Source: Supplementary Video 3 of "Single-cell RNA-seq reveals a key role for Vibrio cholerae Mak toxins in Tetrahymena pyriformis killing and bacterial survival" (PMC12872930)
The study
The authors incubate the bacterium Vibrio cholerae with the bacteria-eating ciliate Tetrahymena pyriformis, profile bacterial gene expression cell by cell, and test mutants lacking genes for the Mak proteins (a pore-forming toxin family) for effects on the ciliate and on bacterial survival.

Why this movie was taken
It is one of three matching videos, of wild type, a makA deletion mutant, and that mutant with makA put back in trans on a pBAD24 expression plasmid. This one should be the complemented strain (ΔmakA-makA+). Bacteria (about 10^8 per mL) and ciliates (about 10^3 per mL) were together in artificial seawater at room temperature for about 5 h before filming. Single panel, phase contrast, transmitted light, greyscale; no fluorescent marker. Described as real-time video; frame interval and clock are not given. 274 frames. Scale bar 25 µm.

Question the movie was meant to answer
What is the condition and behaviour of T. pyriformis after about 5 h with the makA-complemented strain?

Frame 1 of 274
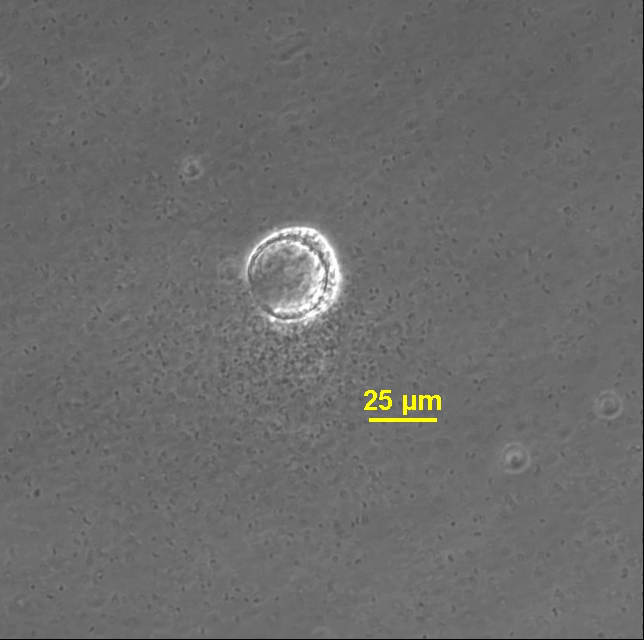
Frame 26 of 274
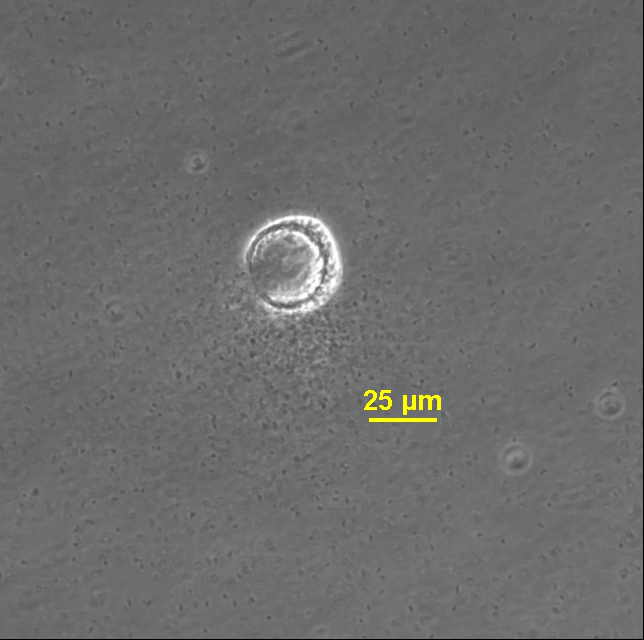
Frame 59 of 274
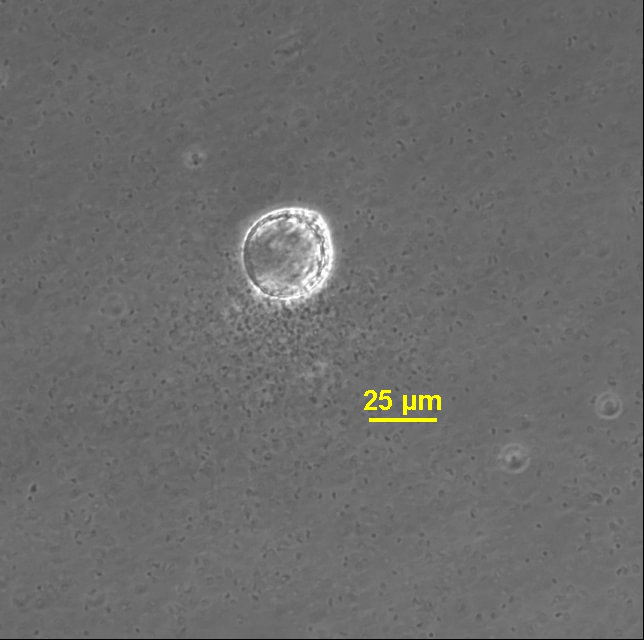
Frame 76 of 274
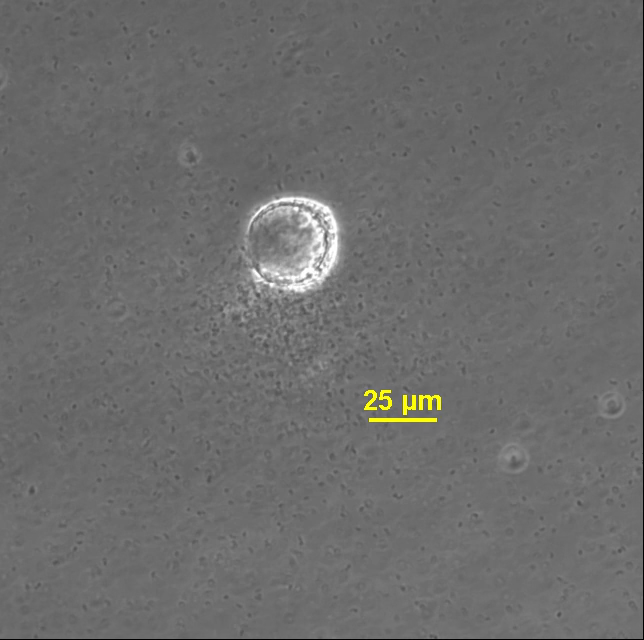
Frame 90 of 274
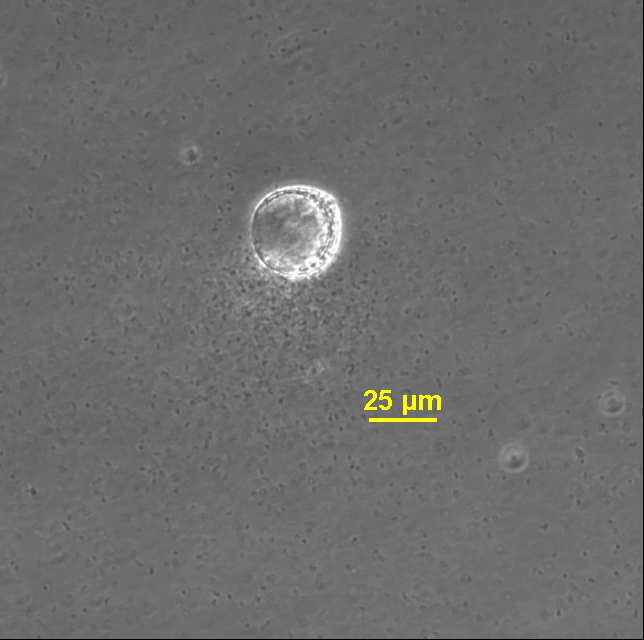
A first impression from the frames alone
The cell may be rounded and hollowed at nearly unchanged volume, rather than swollen. The frames show a nearly round cell about 35 µm across, with a compartment roughly 26-30 µm wide depending on tilt. The notes give about 44 by 31 µm for ciliates in the matching ΔmakA movie. Treating these as a sphere and a prolate ellipsoid, both enclose about 22,000 µm³ and have about 3,900 µm² of surface. If that holds, the injured cell has not gained net volume, yet a compartment of roughly 10,000-14,000 µm³ now occupies about half of it. Water or cytoplasm would then have moved from cytosol into the compartment, or cytoplasm was lost as the vacuole filled. This differs from simple osmotic swelling through a plasma-membrane pore, and my earlier word 'swollen' assumed a net gain. It is inference from two outlines in different cells: height in z is unknown, and cells vary.

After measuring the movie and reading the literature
Dying ciliates look swollen, not equal in volume
The claim that a poisoned ciliate rounds up around a giant bubble without gaining volume does not hold: by one outline rule it is about two to four times the volume of the few healthy ciliates filmed with the toxin mutant, although no single cell was followed from healthy to injured.

No cell was followed from health to injury and no depth was measured, so a change in volume is never seen here; everything below compares different cells.

A ciliate dying after about 5 h with toxin-producing Vibrio cholerae is a ball with a giant compartment inside. The first reader proposed that the ball holds no more volume than a healthy, egg-shaped swimmer, so material must have moved inward. I redrew the cells by one rule.

The injured cell, 1 of 1 in this film, is as described: 36-37 by 34-36 um, about 20,000-25,500 cubic um, with a compartment of about 13,500.

The healthy cells are not. The 44 by 31 um outline takes in the phase halo; only a loose threshold, lying outside the body, gives so large a volume. By the injured cell's own rule, the two control size classes hold about 12,100 and 8,000 cubic um. In 5 of 5 edge rules the injured cell is 1.8-2.3 times the larger class and 2.7-3.8 times the smaller. At least two control individuals were filmed; broken tracks prevent an exact count.

Both wild-type injured cells agree. Hand-placed ellipses give 20,400-25,600 cubic um in 11 of 11 views, and the cell that rolls keeps a width of 34-38 um in 7 of 7. Thus 3 of 3 injured cells exceed the controls. By eye, so do 9 of 9 vesicle-bearing cells in Supplementary Figure 1, though the smallest only slightly.

In the main cell, what remains outside the compartment is 7,800-11,200 cubic um, about one whole control cell. This suggests that the compartment was added, not carved out of the cytoplasm. That is inference from one cell.

Several results weaken this. Supplementary Figure 2 gives only about 1.3-1.5. In Supplementary Figure 1 cells without an obvious giant vesicle also look bulkier than controls, so the gain may not lie only in the compartment. My first wild-type contours gave as little as 15,200, but missed the faint wall. Unequal starting size cannot be excluded, nor can flattening of the main cell.

The source paper already notes the 'enlarged intracellular vesicle' and proposes vacuole pores and lysis, without sizes. Cobra cytotoxin rounds the same ciliate and makes it leak; MakA enlarges vacuoles in mammalian cells. The finding as stated is an outlining artefact. What is left is a rough sign of net swelling; its cause, and what the compartment is, are untested.

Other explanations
1. Equal volume with redistribution of water or cytoplasm (the first reader). For: natural size variation; Supplementary Figure 2 narrows the gap to about 1.3-1.5. Against: 0 of 3 injured cells match a control under matched edges; the non-compartment volume already equals a whole control. About 10%.
2. The injured cells were larger to begin with (different well, cell-cycle stage). For: control classes already differ 1.5-fold; no cell was followed. Against: all 3 filmed injured cells and 9 of 9 in Supplementary Figure 1 are larger. About 15%, untestable here.
3. Flattening makes the sphere volume too large. Parity with the large control needs a height of about 17 um. Against: the rolling wild-type cell keeps its width in 7 of 7 views. Not tested in the main cell. About 8%.
4. Scale or magnification mismatch. Bars agree within 3%, but Supplementary Figure 1's bar disagrees with the videos about twofold, and the bacterial-texture check was inconclusive. About 5%.

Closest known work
Nearest is the source, PMC12872930 (opened): the enlarged vesicle and rounding in the same experiment are already shown; volume is not measured.
PMC7290292 (opened): cobra cytotoxin turns T. pyriformis from teardrop to almost spherical in 5 min, then contents leak. Same rounding; differs in toxin, with no giant compartment or volume in the passages read.
PMC8009392 (opened): MakA increases number and size of vacuoles in mammalian cells. Same toxin; different host; no whole-cell volume in the passages read.
PMC8788688 (opened): V. vulnificus supernatant makes T. pyriformis leak and lyse, acid-based.
Seen only as search results: PMC9536202 (MakA pores in acid endosomes), PMC8617504 (MakABE), PMC4926140 (VacA vacuolation).
Left as new: only a rough size comparison of injured and healthy cells.

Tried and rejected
A check gave no output; a check segmentation leaked into debris and halo. A check thresholds kept only to explain the 44 x 31 um outline. Automatic wild-type contours in a check missed the faint wall and were replaced by hand ellipses in a check, whose automatic refinement drifted outward and is given only as an upper range. Bacterial texture as a magnification check was inconclusive. Absolute sizes from Supplementary Figure 1 were not used because its bar conflicts with the videos. Correction to my earlier draft: the 9-cell range in Supplementary Figure 1 starts at 58 px (about 100,000 px3), not 62 px. Six literature searches were made.

